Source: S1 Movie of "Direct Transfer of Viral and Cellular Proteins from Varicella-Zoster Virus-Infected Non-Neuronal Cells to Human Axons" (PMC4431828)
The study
The authors grow neurons derived from human embryonic stem cells in two-compartment microfluidic chambers, so that axons pass through narrow microchannels into a separate axonal compartment. They add virus-infected non-neuronal cells there and use live imaging, immunostaining and photobleaching to study how infected cells and axons interact.

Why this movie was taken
It is a time-lapse of the axonal side after plating MeWo (human melanoma) cells infected with VZV-GFP, a virus that expresses free GFP from an independent SV40 promoter. The single greyscale panel shows GFP fluorescence. The lower part is the axonal compartment; the darker upper part, labelled "microchannels", leads towards the neuronal cell bodies, which lie beyond the top of the field. Numbered arrows were added by the authors. Filming began 2 h after plating, about the time the cells need to attach. One frame every 5 min; the printed clock (h:min) runs from 02:00 to 05:20. Scale bar 50 µm.

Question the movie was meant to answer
Does GFP fluorescence in the axons change after infected cells are plated, and if so when, where and in which direction?

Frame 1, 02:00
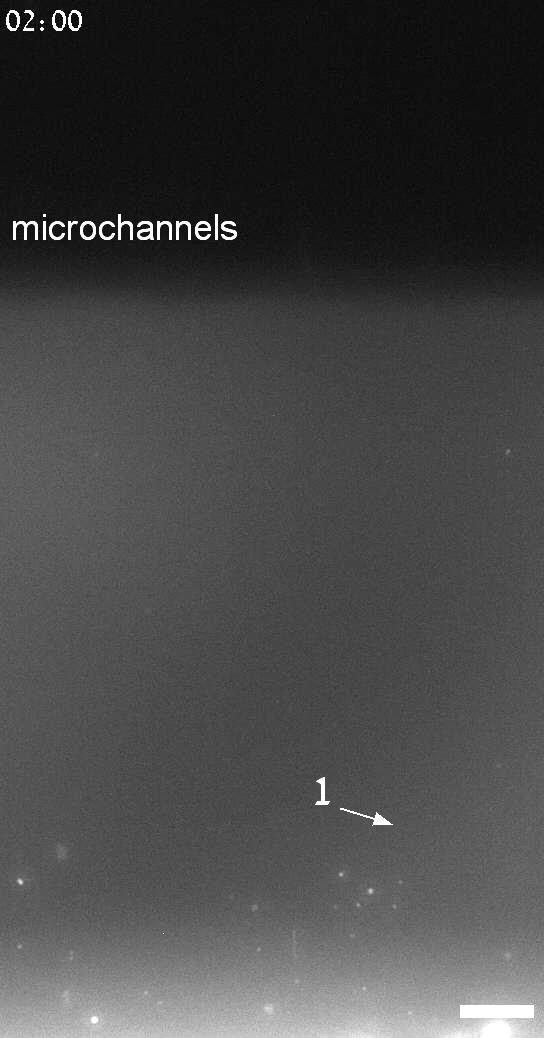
Human neurons have sent their axons through the microchannels into this compartment, leaving their nuclei far beyond the top of the field. Infected MeWo cells, plated 2 h ago, should now be settling and touching those axons. In culture VZV is strongly cell-associated and spreads mainly by cell contact, using envelope glycoproteins that can also fuse neighbouring cells. Normally an incoming capsid would ride dynein along axonal microtubules to the soma and deliver its genome to the nucleus. Only then could the neuron make its own GFP, which would probably take hours and reach these axons from the microchannel side. GFP here is a soluble protein rather than a virion tag, so it reports viral gene expression in a nucleus, or cytoplasm shared with a cell that already expresses it. Timing and direction of any axonal signal can help separate these routes.

At 02:00 the axons carry no clearly detectable GFP: none stands out at arrow 1 or at the channel mouths, with only a faint short streak near the lower edge. The strong glow there probably comes from GFP-filled MeWo cells at or beyond the field edge, and the scattered puncta may be cell fragments. Unlabelled axons are invisible in this channel, so their absence from view does not mean they are missing.

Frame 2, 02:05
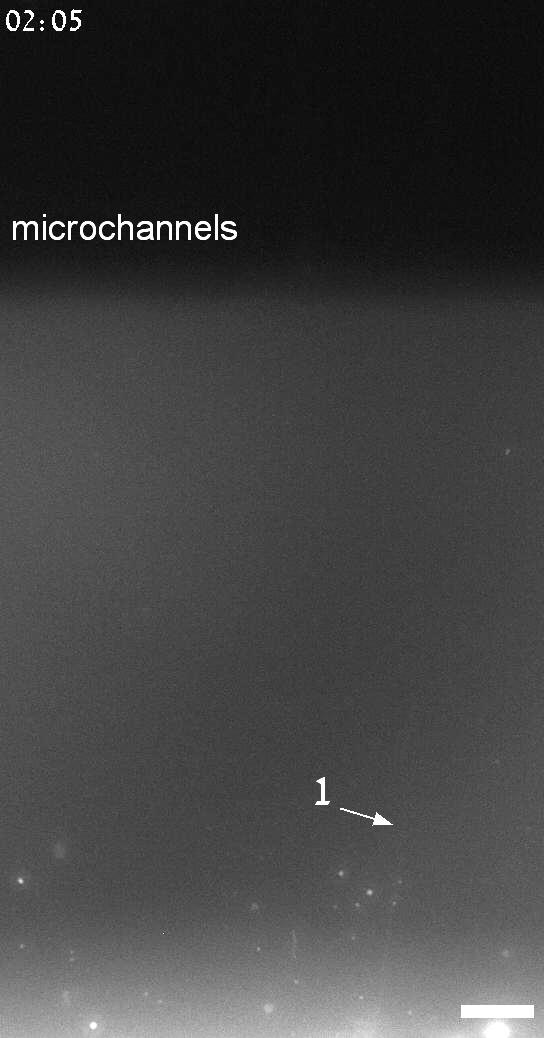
GFP is beginning to enter one axon. A very faint continuous line now runs up from the lower edge to about arrow 1 and perhaps somewhat beyond, some 200-250 µm, where nothing stood out at 02:00. It is strongest toward the infected cells and fades toward the microchannels, with none detectable near the channel mouths. That is the gradient expected if an infected cell has begun to share cytoplasm with this axon; GFP made by the neuron should come from the soma side. The signal is weak, so speed and source are still uncertain. The short streak near the lower edge is unchanged.

The puncta stay essentially in place over these five minutes, which fits debris or cell fragments stuck to the substrate better than cargo moving along axons, since fast axonal transport would carry a particle well over 100 µm in that time. The compartment's haze dims by about a tenth, probably from bleaching or illumination, so the new line is not caused by a brighter background.

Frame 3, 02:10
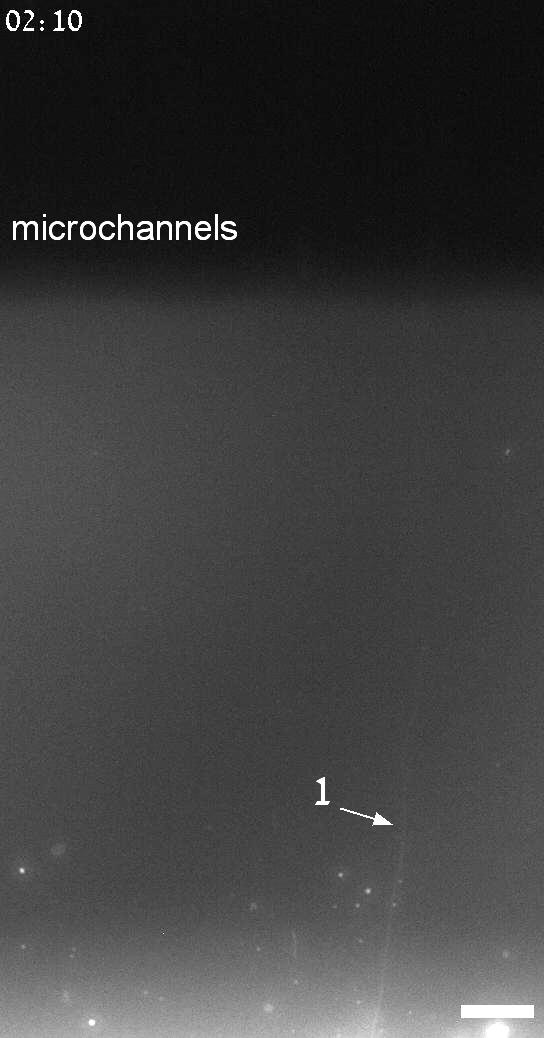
GFP keeps filling this axon from its infected-cell end. Axon 1 is now a plain thin line, about twice as strong near the lower edge as at 02:05. It is clear for roughly 150 µm up to the arrow and fades steadily beyond it, with a barely detectable trace to just below the channel mouths, some 450 µm away. Inside the microchannel no signal is secure.

A growing axon or MeWo process could not cover this distance in five minutes, so GFP is probably entering an axon already there. Neuronal expression should arrive from the soma side, opposite to this gradient. The smooth profile suggests spreading soluble protein rather than discrete cargo. Free GFP diffusing at about 25 µm²/s would carry some protein over the first 200 µm or so in this time, but the faint far trace runs ahead of that. The likeliest source is a fusion pore joining axon and infected-cell cytoplasm, though the contact is out of view. The neighbouring short streak has not changed, so entry appears specific to this axon.

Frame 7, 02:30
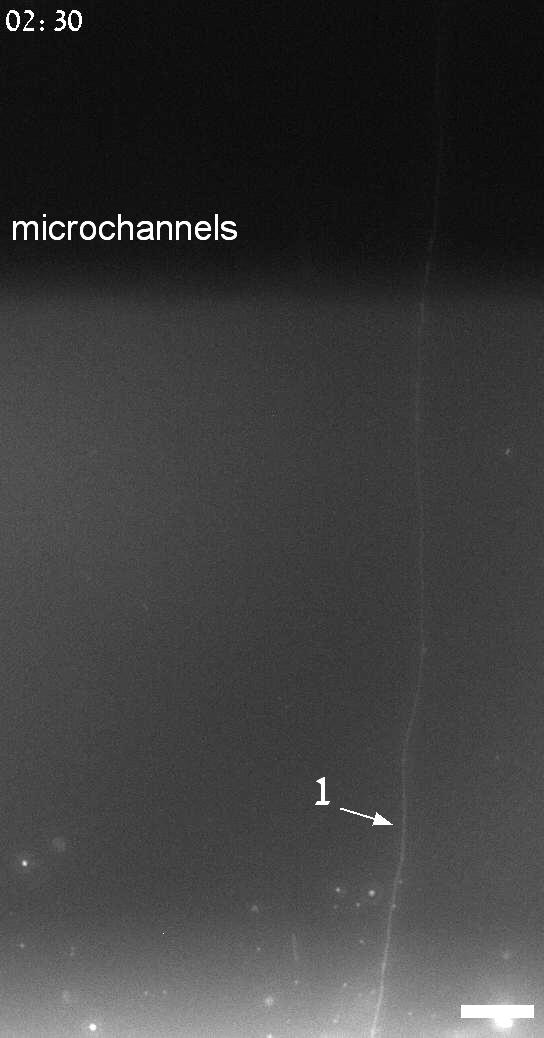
GFP keeps flowing into this one axon and has spread along its whole visible length toward the soma. By 02:15 the axon is faintly labelled past the channel mouth and through the microchannel to the top of the field, some 700 µm. After that fast spread it mainly brightens, severalfold inside the channel by 02:30, and stays strongest toward the MeWo cells, so the connection is probably still open and supplying protein.

Simple diffusion does not explain the first spread. At 25 µm²/s only about half a percent of the source level should reach the channel mouth in 10 minutes, and about 2% in 15, yet at 02:15 the axon there already carries about a fifth of its signal near the lower edge. Cytoplasm may also be pushed through the pore by a pressure difference, or entry began earlier, below detection. Viral genome delivery followed by neuronal GFP synthesis fits neither the speed nor the gradient. The bright spot at the bend above arrow 1 stays put, as a varicosity would, unlike moving cargo. The neighbouring streak is still unchanged, so sharing remains specific to this axon.

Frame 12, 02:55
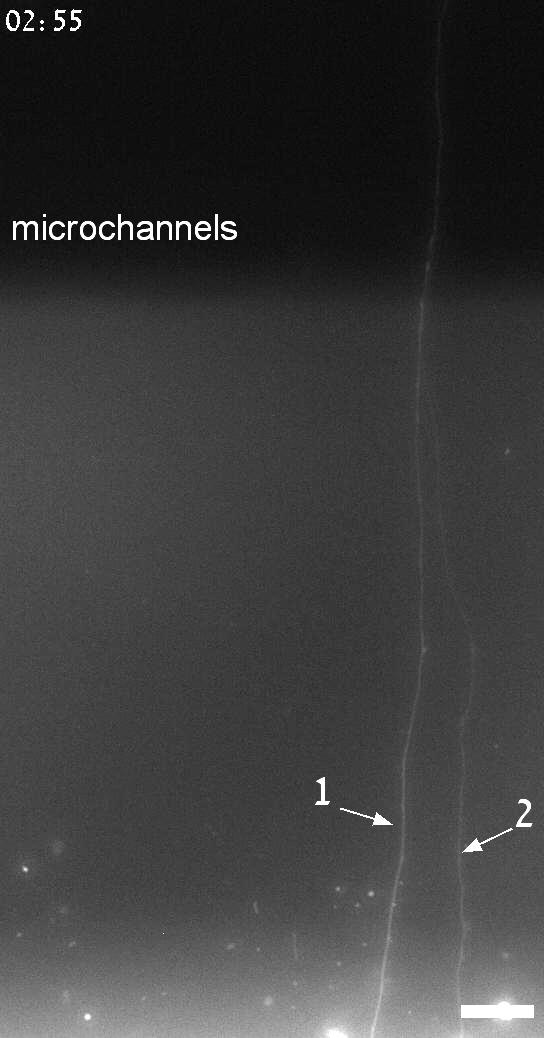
A second axon has now begun sharing cytoplasm with an infected cell. Axon 2 is dark at 02:40 and shows at most a trace near the infected-cell end at 02:45, when the authors first mark it. By 02:50 it is faintly traceable for roughly 350 µm from the lower edge. By 02:55 it is brighter and can be followed for some 440 µm, to where it meets axon 1's path below the channel mouths. It is clearest toward the infected cells and fades toward the soma, as axon 1 did, so GFP probably entered through a separate fusion event out of view.

A side branch filled from axon 1 is unlikely: axon 1 held GFP for about 40 minutes while axon 2 stayed dark, and its filling does not start at their meeting point. The two probably run together without sharing cytoplasm. The repeated rapid filling again suggests that pressure-driven flow may assist diffusion.

Axon 1 keeps brightening, now clearly into the microchannel, so its supply probably persists. The neighbouring streak remains unchanged.

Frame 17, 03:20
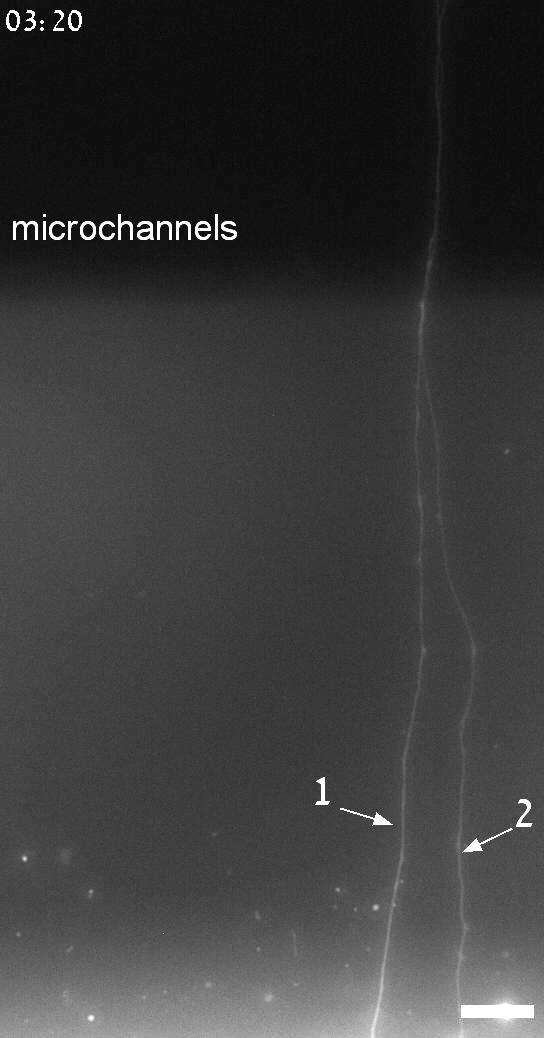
Both axons keep sharing cytoplasm with infected cells, and the changes are now gradual rather than sudden. Axon 2 gains GFP steadily along its whole visible length and by 03:20 is a clear continuous line up to where it joins axon 1's path. This suggests its connection has stayed open since about 02:50.

Axon 1 rises by less than half along its lower part, while the path just below the channel mouth nearly doubles and the microchannel stretch gains about 70%. GFP is probably evening out toward the soma, although axon 2 may add to the signal where the two run together. Diffusion needs over an hour to span 500 µm, so it suits this slow phase better than the initial rapid filling.

The brighter beads on both axons stay in place, like varicosities holding more cytoplasm. A bright body beside axon 1 at the lower edge, probably an infected cell or fragment, is gone by about 03:10 without axon 1 dimming, so it was probably not its only source. No third axon fills, so fusion remains infrequent here.

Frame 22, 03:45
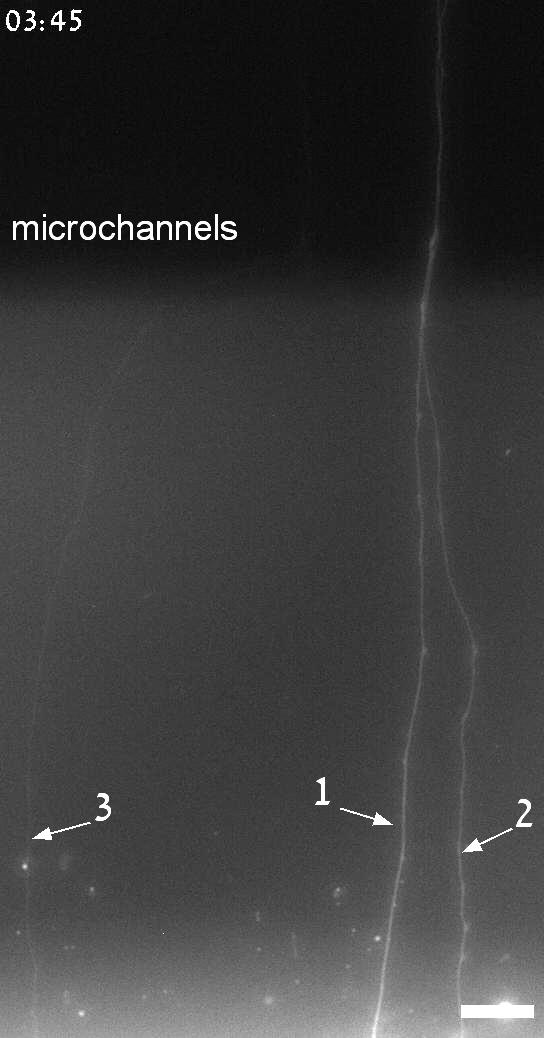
A third axon is now gaining GFP, probably through its own fusion with an infected cell. Axon 3 is indistinguishable from background until 03:30. At 03:35 a trace appears along its lower 200-300 µm, strongest nearest the infected cells, and by 03:40 a faint thread runs most of its length. By 03:45 it can be followed for nearly 500 µm, almost to the channel mouths. GFP is therefore detected first on the infected-cell side, as in axons 1 and 2, and the spread within about 10 minutes is as quick as theirs. A very faint line inside another microchannel may be its continuation, although only a hint of signal joins the two.

Axon 3 lies some 250 µm from axon 1, so a shared branch here is unlikely. Onsets near 02:05, 02:45-02:50 and 03:35 suggest that separate contacts fuse at different times. The bright spot beside axon 3 predates filling and so is probably debris.

Axons 1 and 2 persist, and their shared path gains about 10% below the channel mouth and 40% inside the microchannel, consistent with continued spread toward the somata.

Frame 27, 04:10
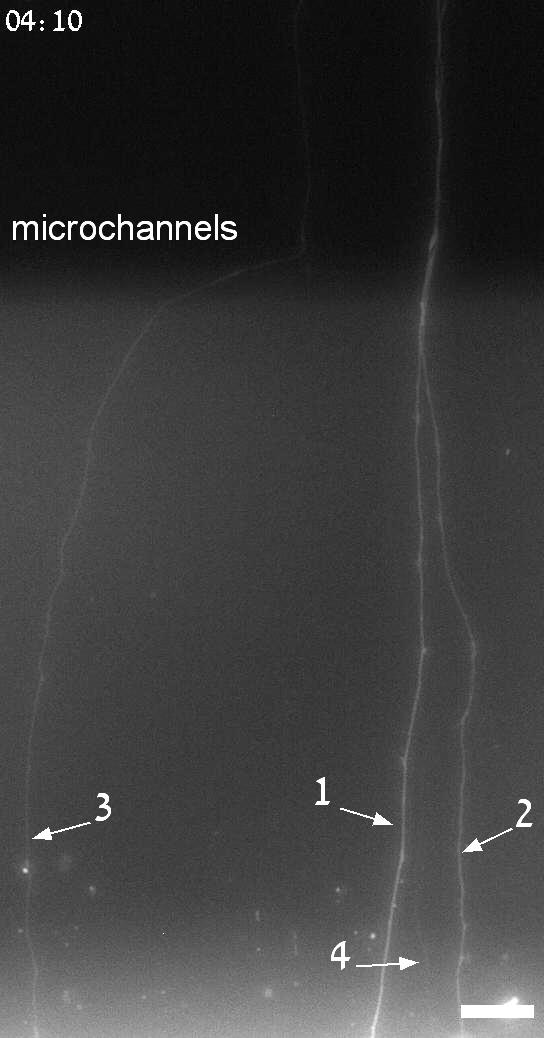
Axon 3 is filling steadily with GFP and now reads as one continuous axon that turns along the channel mouths and enters a different microchannel from axons 1 and 2. The bridging stretch becomes traceable by 03:50-03:55, so the faint channel line at 03:45 was very probably its continuation. By 04:10 some 800 µm is labelled, with the channel stretch faintest. Because that stretch lies against a darker background, brightness alone is a weak guide to direction; the better evidence for entry from the infected-cell side is that GFP was first detected in the lower part. Its separate route also argues against a branch shared with axon 1 in this field. Its shaft is kinked, most sharply at 04:00-04:05, while GFP runs on through the bends.

A fourth axon has begun to fill. The authors mark it from 03:55; a thread beside arrow 4 is detectable by 04:00, and by 04:10 it runs for roughly 100 µm between axons 1 and 2, fading away from the infected cells. Another fusion is probable, though the signal is still weak. Axon 1 is steady near the infected cells but gains about a quarter along its upper half, as expected if GFP keeps evening out toward the somata. The frames cannot show whether the pores remain open.

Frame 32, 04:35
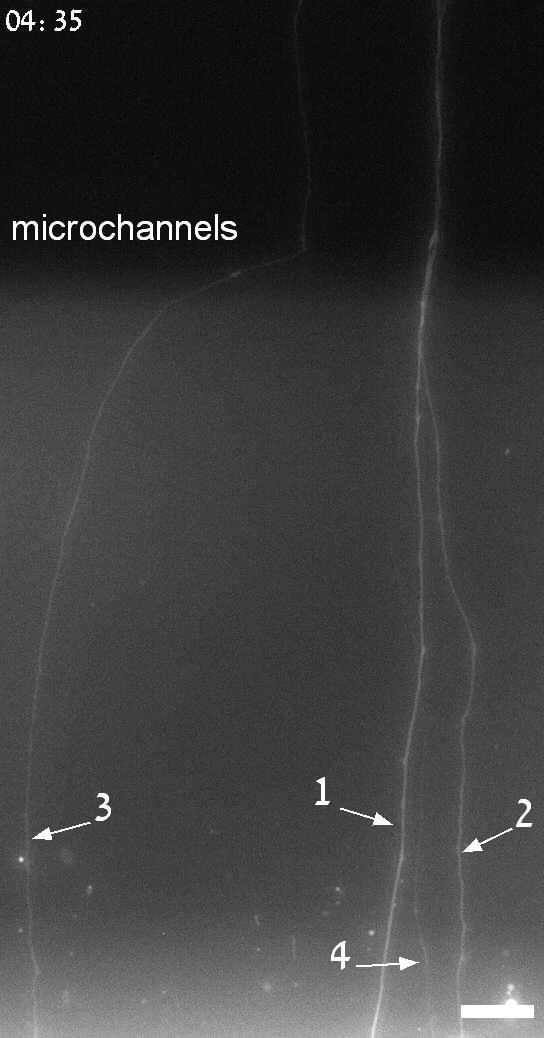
Axon 4 keeps filling with GFP, probably through another fusion with an infected cell. Its thread firms up from 04:15, and by 04:35 it runs from the lower edge past arrow 4 for nearly 200 µm between axons 1 and 2. From about 04:25 a very faint line also bows out from axon 1's bend on the opposite side, so axon 4 probably crosses axon 1 there and continues toward the channels. The thread fades away from the infected cells and its nearest part gained GFP first, fitting entry from that side. A branch of axon 1 should have filled with it some two hours earlier, so a separate axon is likelier.

Axon 3 stays labelled into its microchannel while its shaft straightens in steps: a kink in the lower half at 04:15 is gone by 04:20, and a bend higher up sharpens again at 04:20 before relaxing by 04:35. Axons carry tension, so it probably slipped off adhesion points there. A bead near the channel mouth, already faintly present at 04:10, brightens and stays put, perhaps a varicosity filling with cytoplasm rather than moving cargo. Axons 1 and 2 change little.

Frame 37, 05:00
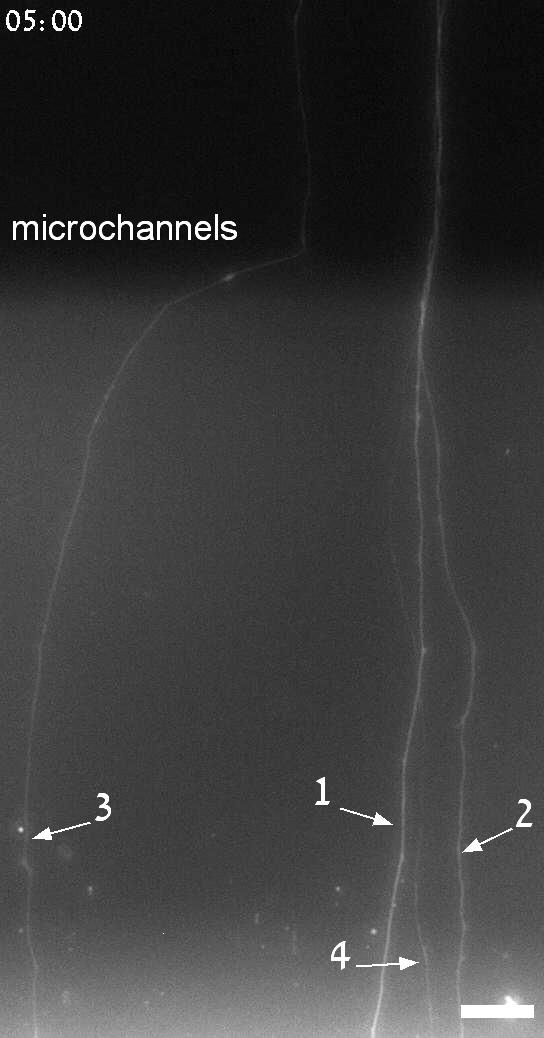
Axon 4 is still filling with GFP on both sides of the point where it meets axon 1. By 05:00 its thread is clearer up from arrow 4, and the bowed line beyond axon 1's bend has roughly doubled since 04:35 and can be followed back toward the bundle below the channel mouths. This puts some 400 µm of axon 4 in view and fits an axon that crosses axon 1 and continues without taking GFP from it. A fine branch of axon 1 that filled very late cannot be wholly excluded.

Axon 3 stays filled while its shape shifts locally: a small kink is visible just below arrow 3 by about 04:55, and another on its upper shaft creeps some 15 µm toward the infected cells between 04:45 and 04:55, then relaxes. This probably reflects changing tension or adhesion. The bright spot beside it, which I called debris, now moves about 20 µm toward the channels, mostly after 04:50. At roughly 0.03 µm/s, and lying off the shaft, it suits a loosely attached fragment better than fast axonal cargo. Axons 1 and 2 change little.

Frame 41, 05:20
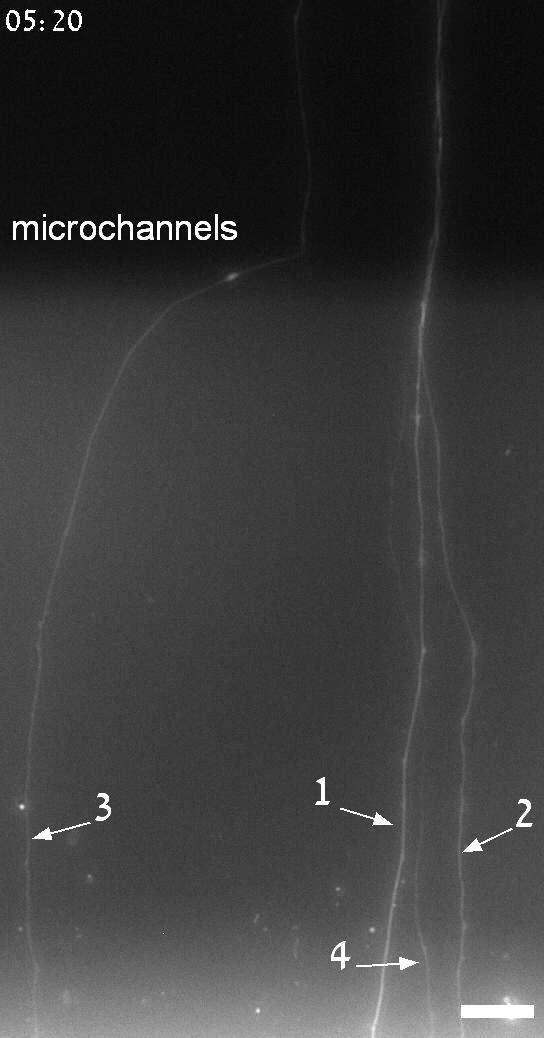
Axon 4 holds its GFP and gains a little more, mainly in the stretch beyond axon 1's bend. The bowed line there is now clear along its length, running back toward axon 1 below the channel mouths. This supports a separate axon that crosses axon 1 and joins the bundle, with roughly 400 µm in view; a branch of axon 1 is unlikely, since axon 1 was filled about two hours before this line appeared.

Axon 3 loses its kink below arrow 3 by about 05:15, probably as tension or adhesion readjusts. The bright spot beside it moves another 15 µm toward the channels but nearly stops by 05:20, again unlike fast transport. Axons 1 and 2 stay continuous and change little.

Over the movie, four axons gained GFP one after another, each first toward the infected-cell side. Cytoplasmic sharing through fusion explains this best, but the pores are never visible, and free GFP cannot show whether capsids entered.

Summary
Human axons enter this compartment through microchannels, far from their nuclei. VZV-infected MeWo cells express soluble GFP and probably carry the viral glycoproteins gB and gH-gL, which fuse cells in other work (PMC4038623). At 02:00 no numbered axon holds detectable GFP. Axon 1 fills from the infected-cell side from 02:05, is traceable almost to the channel mouth by 02:10 and through its microchannel, some 700 µm, by 02:15. Axon 2 follows from 02:45-02:50, axon 3 from about 03:35, and axon 4 from about 04:00. Axons 1 and 2 share a microchannel path, which axon 4 appears to approach; axon 3 enters another. After each onset the signal rises gradually and persists to 05:20, as GFP evens out toward the somata. The axons probably received ready-made protein through fusion with infected cells. Viral entry followed by neuronal GFP expression should take longer and label axons from the soma side; in other human neurons infected through their axons, a late capsid reporter increased in the cell-body compartment between 3 and 7 days (PMC9693540). The contacts lie out of view, so the pores are inferred.

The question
Yes: GFP appears in four axons one after another, beginning about five minutes into filming. Axon 1 shows direction best: at 02:05 it is labelled only toward the infected cells, and the signal then extends to the channel mouth and into the channel by 02:10-02:15. Axon 2 repeats this at 02:45-02:55. Axon 3 (from 03:35) also gains signal first near the infected cells and last in its microchannel. Axon 4 (from about 04:00) fills near arrow 4 before the stretch beyond axon 1, but its weak signal makes direction less certain. The movie clearly answers whether, when and where, and shows spread toward the somata for axons 1, 2 and 3, with weaker support for 4. It does not show fusion itself, soma labelling or capsid entry.

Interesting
1. First filling outpaces simple diffusion in axons 1-3. Axon 1's level near the channel mouth is already about a fifth of that near the infected cells at 02:15, where diffusion even from 02:00 would give only a few percent. Pressure-driven flow through a pore could explain it, or earlier entry below detection. The speed is fairly secure; the cause is uncertain. Faster, more sensitive imaging with the contact in view, inert tracers of different sizes and osmotic shifts would separate these.

2. Axon 2 stays dark for about 40 minutes, and axon 4 for nearly two hours, while sharing a path or crossing with GFP-filled axon 1. Axons sharing cytoplasm with infected cells may therefore not readily fuse with neighbours, perhaps because fusogens stay near the contact. The separation is fairly secure; the cause is a guess. Labelling glycoproteins along filled axons, and following bundles for longer, would test it.

3. Axon 3 bends and straightens repeatedly, losing one kink at 04:15-04:20 and relaxing another by 04:35, yet stays continuous, while axon 1 remains intact for over three hours after filling. Axons may tolerate cytoplasmic sharing, with local tension or adhesion changing. The shape changes are clear, but a link to infection is uncertain. Unfilled and uninfected controls, with adhesion and calcium imaging, would test it.

